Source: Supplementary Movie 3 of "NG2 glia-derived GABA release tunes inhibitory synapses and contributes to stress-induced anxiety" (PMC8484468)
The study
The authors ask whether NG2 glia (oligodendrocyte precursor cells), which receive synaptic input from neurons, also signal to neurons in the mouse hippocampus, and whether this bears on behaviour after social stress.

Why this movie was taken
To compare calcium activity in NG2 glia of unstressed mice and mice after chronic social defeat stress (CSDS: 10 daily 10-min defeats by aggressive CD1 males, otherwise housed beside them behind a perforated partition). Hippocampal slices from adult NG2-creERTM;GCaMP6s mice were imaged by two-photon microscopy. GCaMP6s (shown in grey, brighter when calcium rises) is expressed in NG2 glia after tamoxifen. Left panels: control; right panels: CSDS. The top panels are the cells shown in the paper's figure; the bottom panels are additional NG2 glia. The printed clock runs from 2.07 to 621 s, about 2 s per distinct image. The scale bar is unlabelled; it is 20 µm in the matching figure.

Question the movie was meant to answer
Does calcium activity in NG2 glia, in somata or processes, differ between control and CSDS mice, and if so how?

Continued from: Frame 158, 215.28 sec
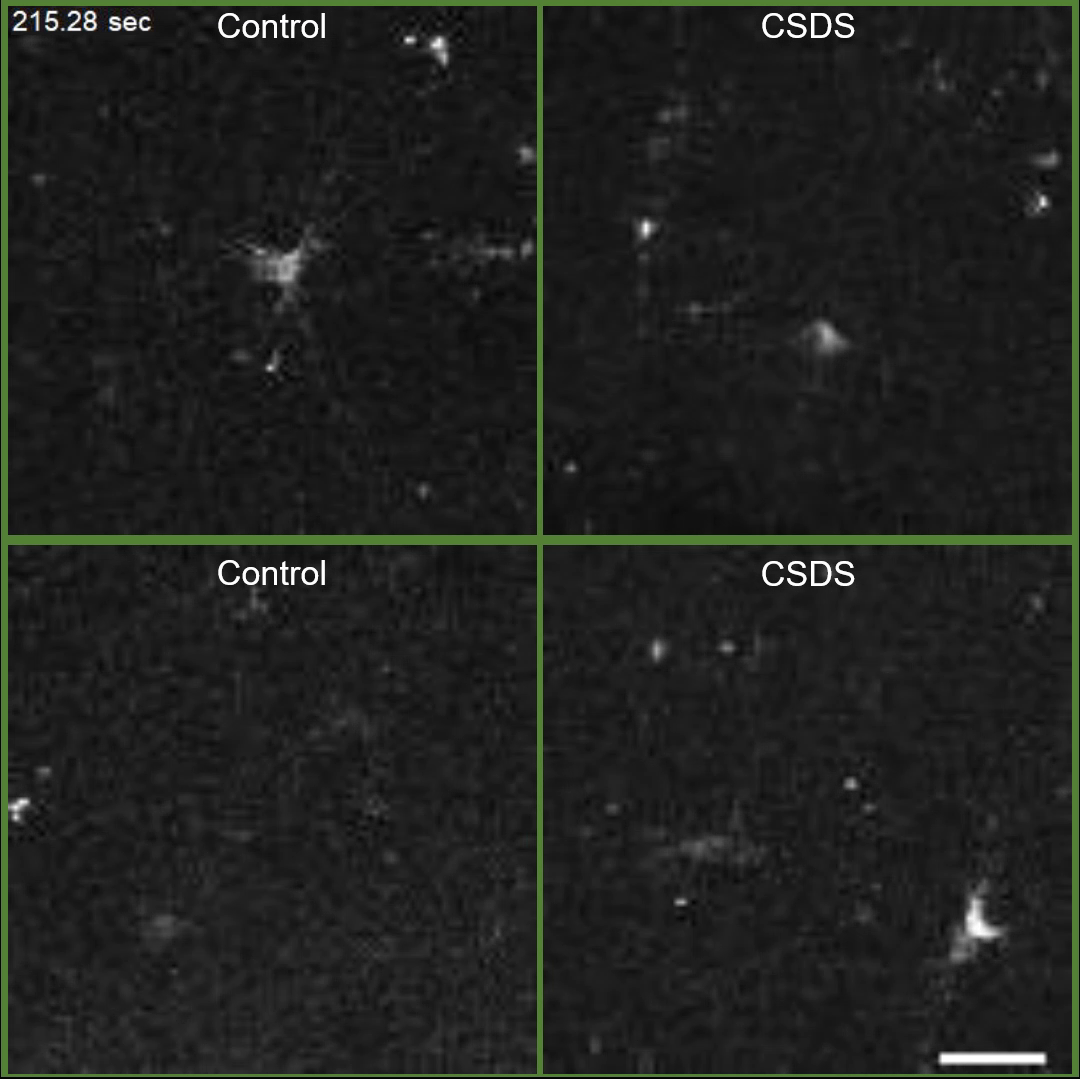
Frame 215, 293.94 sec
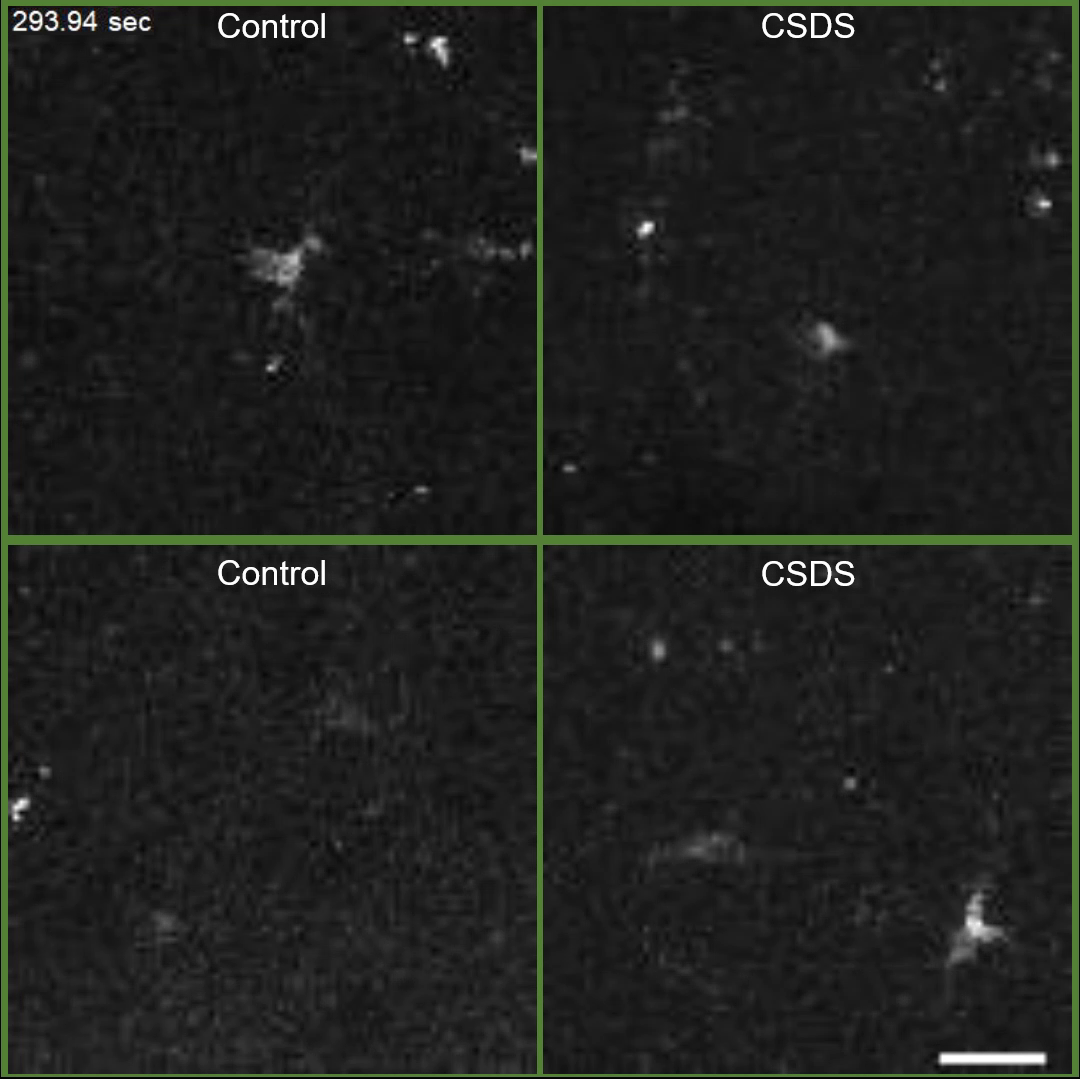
The upper CSDS cell enters a quieter period, with smaller and weaker process calcium transients than its earlier long-branch events. The faint stretch lateral to its soma is gone by 228 s. A stub about 10 µm long beside the soma lights for only about 2 s near 252 s, a short segment and a separate spot appear at 279–284 s, and another small group at 288–292 s; all are dark by 294 s. The soma stays visible throughout, so drift out of focus is unlikely. Local drive may be sparser, or stores and channels still recovering.

In the lower CSDS field, a distal tuft appears from about 248 s, is strongest as a short branching cluster at 257–259 s, fades by about 271 s and returns weakly at 279–284 s. A thin stem runs from it toward the left soma at 257–263 s, so it is probably that cell's distal arbor, with calcium reaching the stem only faintly.

The upper control cell shows a thin process descending from its soma at 228 s, faded by 242 s, and a short lateral stretch at 236–240 s. The cluster at the margin of the lower control field relights from about 226 to 242 s. With both groups showing weak, local activity here, this interval does not strengthen a stress difference.

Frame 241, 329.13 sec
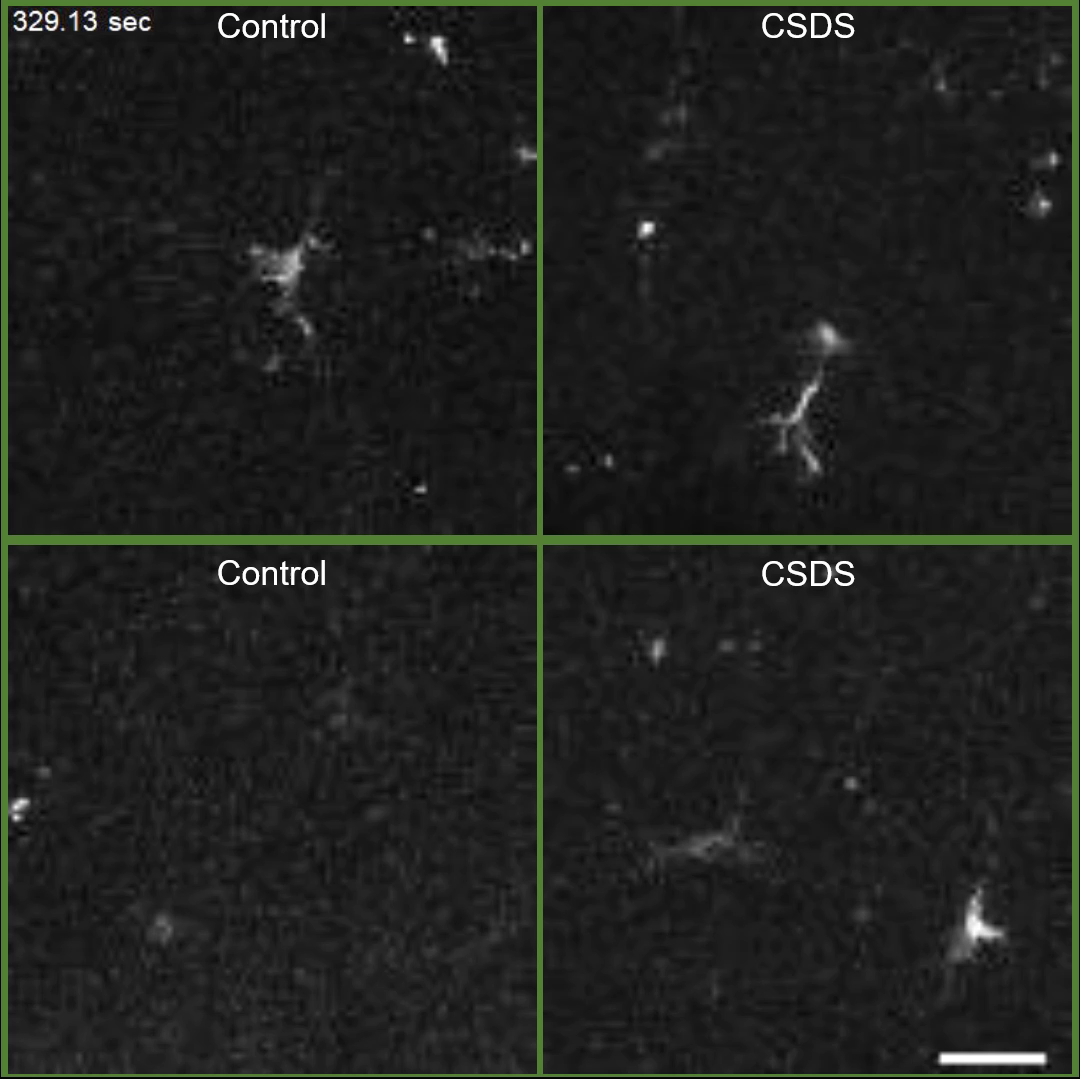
The upper CSDS cell ends its quiet period with a strong calcium transient that fills a whole forked branch. The process is dark at 323 s. A spot beside the branch point lights first at 325 s, the fork and a weaker parent process follow at 327 s, and by 329 s calcium runs from just beyond the soma through the branch point into the daughter twigs, over a path of roughly 20–25 µm. The rise therefore probably began at or near the branch point and spread both ways within about 4 s, which fits regenerative channel opening or store release better than entry from the soma. The soma barely changes, so the domain stops short of the cell body. The lull did not reflect a lasting loss of signalling capacity.

The upper control cell also signals: a process descending about 10 µm from its soma lights by 319 s and is still strengthening at 329 s, a sustained rise rather than a flicker. In the lower CSDS field, a thin process lateral to the left cell appears briefly near 310 s, then a fine twig beside its soma is lit from 317 s. Both groups are active, but the largest event is again in the upper CSDS cell.

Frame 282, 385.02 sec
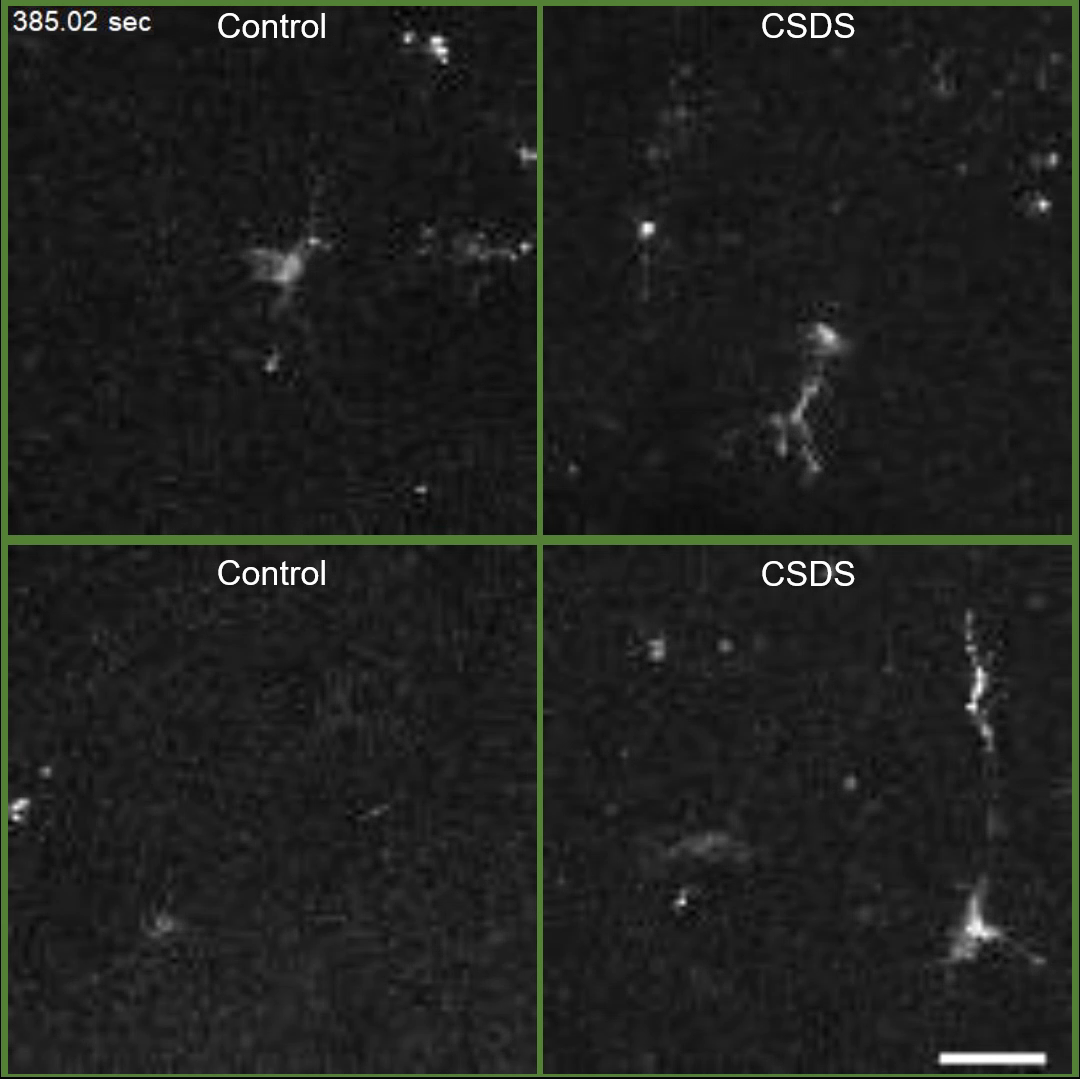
The upper CSDS cell re-excites the same forked branch and now holds its calcium up far longer than before. The first rise is almost cleared by 339 s, but from 346 s the fork is lit again, more strongly and with a side twig recruited by 348–350 s. The branch remains lit to 385 s, while the side twig fades by about 356 s, refills to its tip at 362–366 s and fades again. Clearance had worked within 10 s, so this plateau probably reflects renewed entry or store release, in overlapping events that the thin twig resolves. The soma stays nearly steady.

The lower right CSDS cell lights a distal segment abruptly: its far tip shows a faint rise at 383 s, and about 25 µm is bright at 385 s. A faint thread suggests it belongs to this cell, some 30 µm from its soma, so even remote arbor can signal on its own, filling within about 2 s. A thin process beside the soma has also lit.

In the upper control cell, the descending process stays lit to 344 s, about 27 s in all, then drops within 2 s, leaving a distal spot; a lower control streak stays only a few micrometres long. Control events can therefore last too; the contrast here is mainly in size and brightness.

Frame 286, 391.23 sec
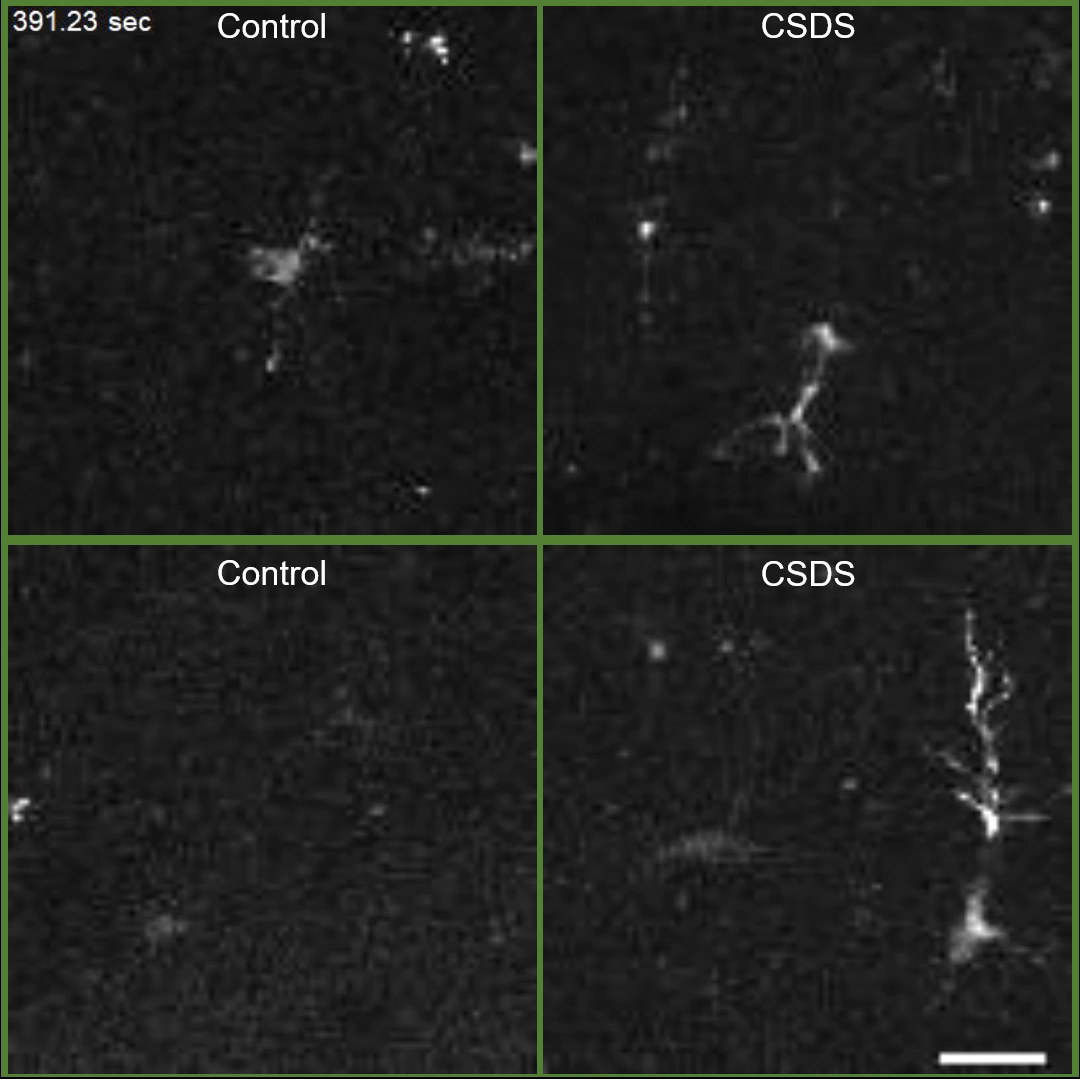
The lower right CSDS cell now spreads its distal calcium rise through most of a branch arbor, the most extensive event so far. Within about 2 s the lit zone advances some 17 µm toward the soma, ending at a bright branch node. Side twigs then fill over the next 2–4 s, giving a lit path of about 40 µm with several offshoots. The node outshines the stretch leading to it, so passive dilution from the tip is unlikely. Regenerative store release or channel opening, or a second site firing at the node, fits better. The invasion stalls about 10 µm short of the soma, which shows no surge, and the thin process beside it fades. That gap could be a barrier, or the process may leave the focal plane there.

In the upper CSDS cell, the faded side twig refills to its tip, supporting renewed calcium supply during the plateau. The upper control cell faintly regains its descending process; the lower control cells stay near baseline.

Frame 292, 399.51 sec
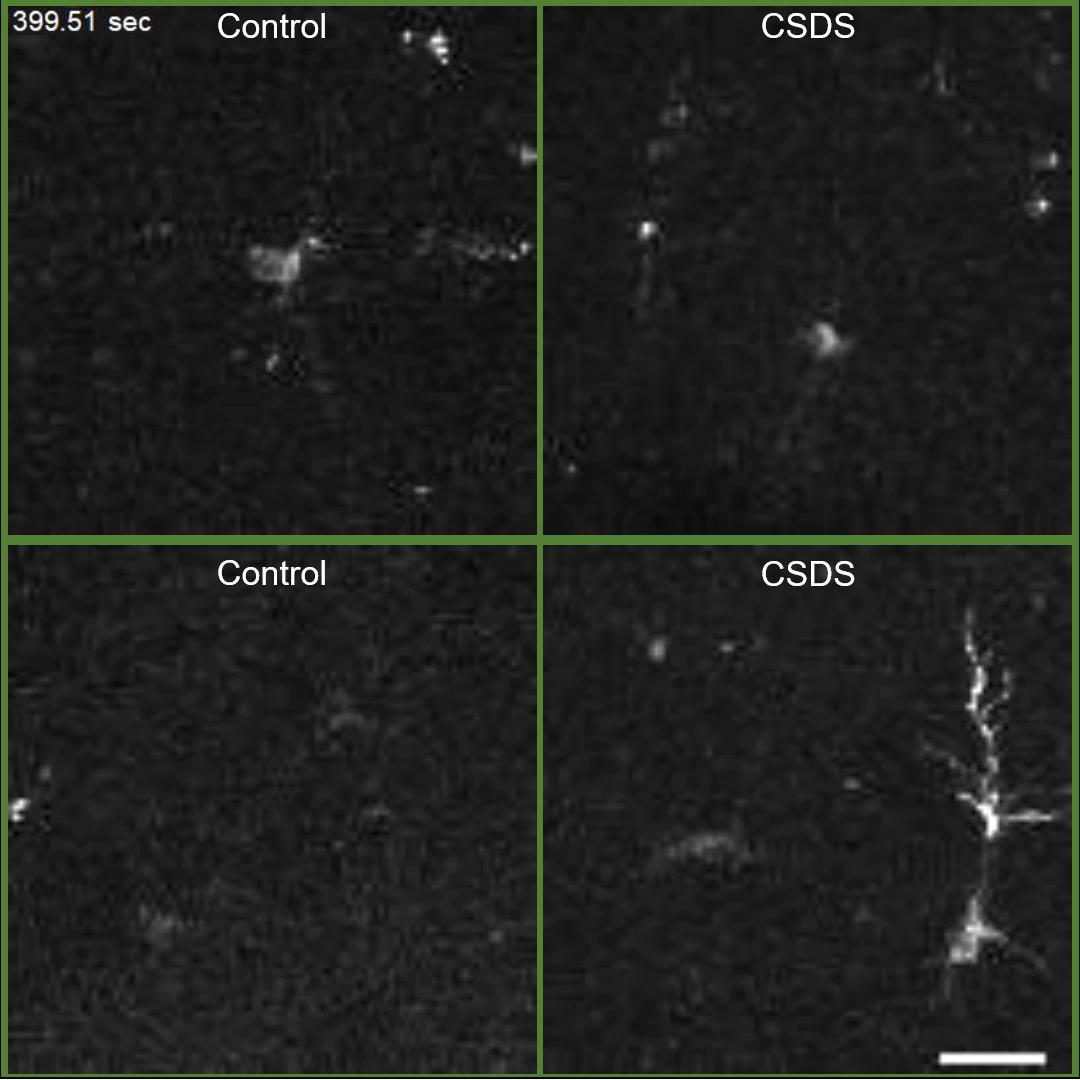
The upper CSDS cell finally loses the calcium supply behind its roughly 45 s plateau. The forked branch dims by 393 s, with the side twig leading again, is a faint outline by 395 s and is gone by 399.5 s, while the soma persists. This clearance is about as fast as after the first rise, so pumps and stores were not failing; renewed entry or release had probably kept the branch high. The side twig's early loss fits the fast extrusion expected from a thin process with little volume.

The lower right CSDS cell instead sustains its arbor-wide rise. The node and main branch stay bright, a lateral twig about 10 µm long strengthens, and the finer upper twigs weaken slightly. A thin thread now links node to soma, showing that the process does not simply leave the focal plane there, but calcium in it is still weak. At 399.5 s the soma lobe farthest from this link brightens by about a third while the pole facing the link does not, so this part of the soma probably raises calcium from its own source rather than receiving it along the thread. In the upper control cell, the descending process fades to a distal spot; the lower control cells stay near baseline.

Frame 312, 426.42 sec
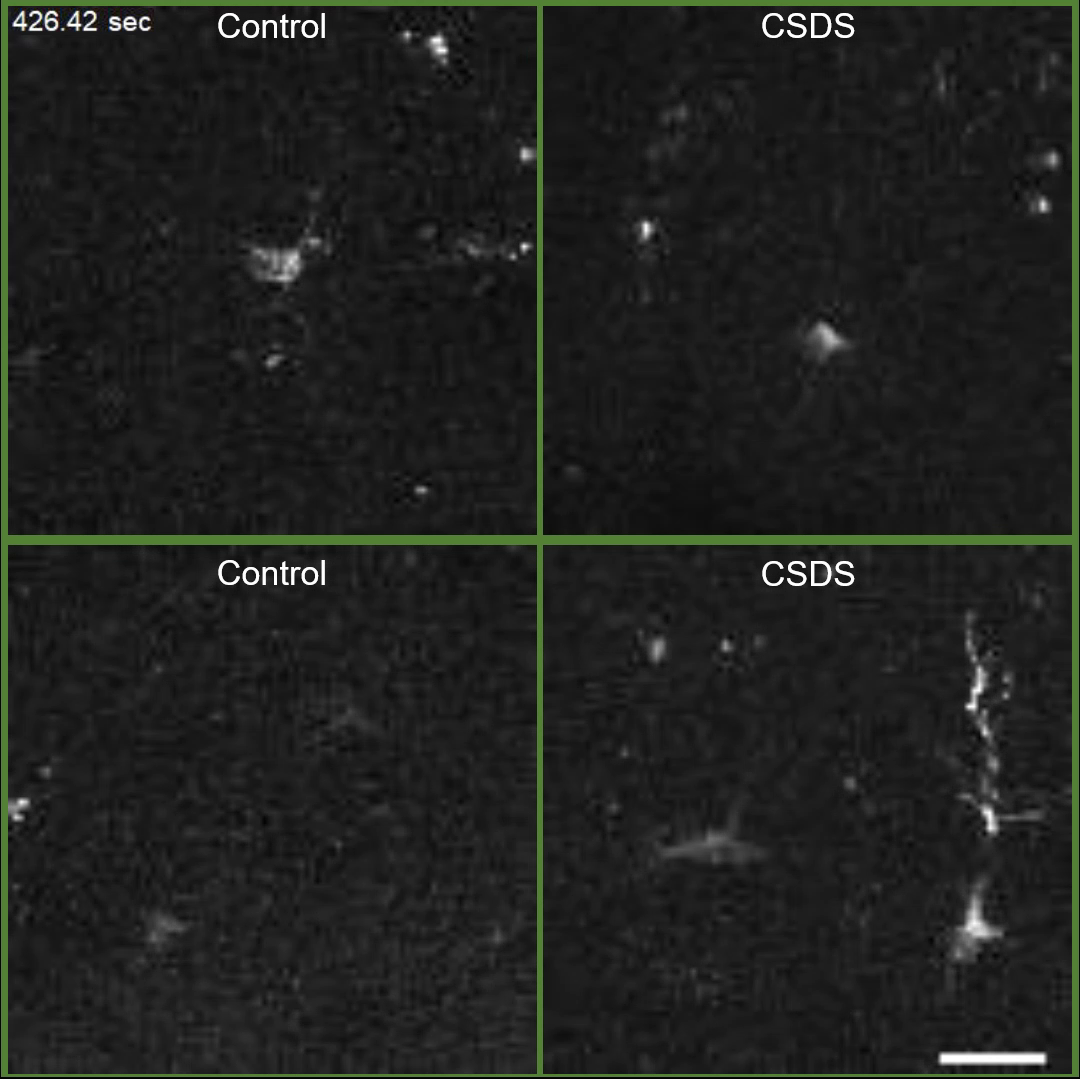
The lower right CSDS cell now links its arbor-wide calcium rise to the soma, but the two ends of the soma do not respond in the order that simple spread predicts. The lobe far from the branch brightens at 399.5–401.6 s, before the process between node and soma is lit. That process fills along its length only at 403.6 s, and the adjoining pole of the soma peaks next, at about 406 s. Calcium probably did invade the near pole along the link, perhaps delayed because the thicker proximal process and soma dilute it, while the far lobe had its own entry or release. A shared electrical signal could have triggered both.

The link dims from about 412 s and is dark by 426 s, and the near pole returns to its earlier level by about 416 s. The node and distal trunk stay bright, over 40 s after onset, while lateral twigs weaken, so calcium supply now seems limited to the trunk. Renewed entry or store release probably maintains it.

The left cell's soma and an ascending process brighten from about 416 to 424 s, probably a modest somatic calcium rise. The upper CSDS cell has no new branch event, and control cells show only weak flicker.

